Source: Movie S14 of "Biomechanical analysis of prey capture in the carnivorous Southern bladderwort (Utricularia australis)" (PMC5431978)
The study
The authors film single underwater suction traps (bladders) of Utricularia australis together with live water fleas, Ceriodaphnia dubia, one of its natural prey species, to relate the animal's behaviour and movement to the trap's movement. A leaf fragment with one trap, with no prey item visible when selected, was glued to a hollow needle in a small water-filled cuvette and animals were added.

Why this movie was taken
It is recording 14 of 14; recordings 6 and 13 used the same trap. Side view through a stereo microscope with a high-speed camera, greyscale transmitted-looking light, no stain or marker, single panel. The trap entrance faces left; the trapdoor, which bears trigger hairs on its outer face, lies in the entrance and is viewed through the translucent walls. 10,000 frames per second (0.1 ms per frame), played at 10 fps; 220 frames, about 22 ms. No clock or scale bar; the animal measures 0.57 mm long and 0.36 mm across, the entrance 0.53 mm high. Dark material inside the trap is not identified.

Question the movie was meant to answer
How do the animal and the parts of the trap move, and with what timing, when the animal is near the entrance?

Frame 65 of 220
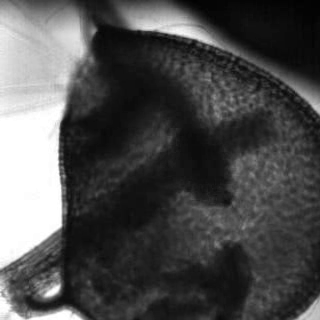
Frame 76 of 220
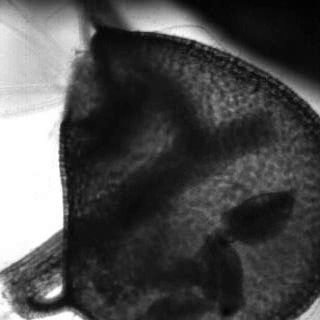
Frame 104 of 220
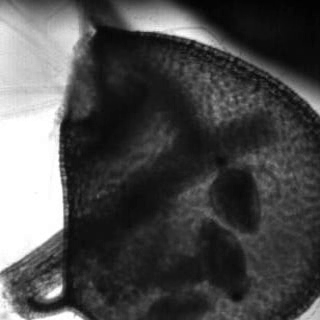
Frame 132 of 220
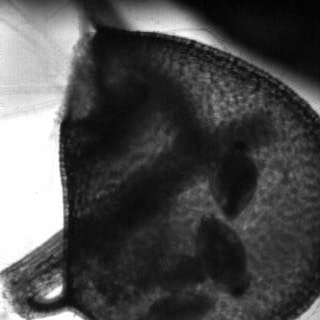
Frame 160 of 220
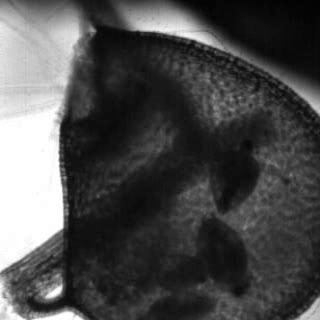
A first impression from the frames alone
The door recovers in two stages: early return to the threshold, then a delayed, accelerating snap back to its convex shape. The knob-studded door edge is back at the threshold by about frames 88-94. The pale zone that marks the inward dent stays wide through about frame 163. It has narrowed slightly by 169-176, is clearly narrower at 182, and is back to pre-firing width at 188, when the trigger hairs project outward again. Slow creep followed by a fast finish resembles a delayed snap-through. That could come from viscoelastic or water-redistribution relaxation of a bent shell, or from residual pressure decaying past a threshold. Known work describes door unbuckling with very variable delay. The closed-but-buckled plateau and the accelerating approach to the flip are the parts worth measuring. Front-wall motion stops (about frame 78) before the door edge is fully back, so the plateau is not simply continued visible wall recoil.

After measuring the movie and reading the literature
Bladder trapdoor swings back, waits, then pops outward
After one bladderwort trap sucked in its prey, its door swung part of the way back within about 3 ms, stayed dented inward for roughly another 9 ms, and then popped back to its outward-bulging shape in about 1 ms; three of five other recordings clearly show a similar wait and pop.

What could not be tested comes first: no view or tracer shows whether the door is sealed during the pause, and nothing here separates the door's own relaxation from decaying pressure as the cause of the final flip.

A bladderwort door is a thin shell that bulges outward when set, buckles inward when touched, swings open and must then regain its bulge. The first reader saw that recovery happen in two stages. The pixels agree, with corrections.

In S14 the door boundary returns quickly from its innermost position at about frame 64 and slows by about frame 80. It then stays dented for roughly nine milliseconds. Row 95 is indistinguishable from still between frames 120 and 172, but row 85 creeps, and about a quarter of the remaining recovery is creep. The boundary then accelerates to about 7 px/ms and finishes by frame 188-190. The trigger hairs reappear outside at frames 185-188, a separate sign that the shell has flipped. The front wall shows no step.

The knobs used to place the door edge at the threshold are mainly at the upper, hinge end. Hairs near the threshold do return by about frame 90, but the free edge is in shadow. Early closure is inferred from near-still walls and prey speed near zero in Fig S12.

Of five other movies, three clearly repeat plateau and flip: S13 and S6 from the same trap, and S5 from another. S7 is equivocal because its entrance is swinging at the time, and my correction for trap motion failed. S10, a fast-closing event, has no long plateau. The count is 4 of 6 events, from 2 traps.

The departure from the plateau is roughly exponential, time constant about 0.3 ms, in both movies fitted. That fits escape from a shape losing stability, but no other curve was compared. Against it, S6 creeps before its flip, walls still settle slowly through the plateau, and the S7 interior changes fastest around its flip. Residual pressure is an equal rival.

The source paper says the door re-closes by an inverted sequence and finally regains its convex curvature. It lists 12.9 ms for this event and plots it as one block shaded as suction. The nearest review describes un-buckling with hair unfolding over 0.5-300 ms, and closure before full inflation. The ingredients are known. Left as new is the split into swing-back, dented plateau and flip within single events, and the suggestion that 'suction duration' in such events includes a parked door. It is a modest refinement, not a new mechanism.

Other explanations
1. Residual pressure or slow inflow holds the door dented and the flip marks its decay (about 40%). For: wall-texture difference in S14 falls slowly, 0.008 at frame 130, 0.004 at 178, 0.002 at 188; S7 interior difference falls 11.3 (frame 150), 9.7 (165), 8.2 (172), 6.4 (180), i.e. fastest near the flip, although that trap is also swinging. Against: no step in the S14 front wall at the flip (59.25 to 59.0 px, frames 180-188). The texture trend is weak either way, since late frames resemble the final frame partly by nearness in time.
2. Door open until the flip, as the paper's shading of the whole phase as suction implies (about 20%). Against: upper knobs and threshold hairs back by about frame 90, prey and front wall nearly stopped. Not excluded, because the free edge is hidden.
3. Water swirl or prey pressing on the door (about 10%). Against: a plateau in the largely air-filled S5; only one clear air-filled case, since S7 is equivocal.
4. Optical, compression or whole-trap swing artefact (under 5% for S14). Against: local, hairs move with it, front wall still. My trap-motion subtraction for S6, S7 and S5 is NOT valid: it returned shifts of at most 0.4 px where kymographs show the entrance moving many pixels. For S6 and S5 the kymographs show the wall nearly still at the flip; for S7 they do not, so a swing contribution there is open.

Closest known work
Nearest: PMC4717191 (review, opened). It says the door 'recloses by regaining its original curvature (unbuckling and concomitant unfolding of the trigger hairs) within 0.5-300 ms', driven by the door's reset force, often much slower than opening, and that it is reclosed before the walls are fully inflated. Same: un-buckling, hair unfolding, variable delay, early closure. Left as new: splitting one event into swing-back, dented plateau and fast flip, with speeds.
PMC5608911 (opened at search terms): U. gibba door regains its curvature in 15-40 ms; some other species' doors do not regain set posture on closing. One duration per event, no sub-stages found.
PMC3103537 (opened at search terms): pressure-threshold door buckling and firing times; no re-closure stages found.
PMC5431978: source paper. The 2011 Vincent and Joyeux mechanics papers cited in these were not found in the searches and may already show this sequence.

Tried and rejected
Registration of trap motion in S6, S7 and S5 failed (at most 0.4 px where kymographs show large movement), so the relative tracks are withdrawn. Threshold tracking on rows 100 and 105 jumped between edges; row 80 is noisy. Tracks are lost while prey crosses. Automatic flip timing in S10 picked frames 107-110, probably the bubble; its kymograph shows a jump at about frame 128, judged by eye only. Wall-texture correlation cannot separate relaxation from nearness to the reference frame. Air area in S7 was not segmented. Threshold contact was sought by contrast stretching and is not resolvable.

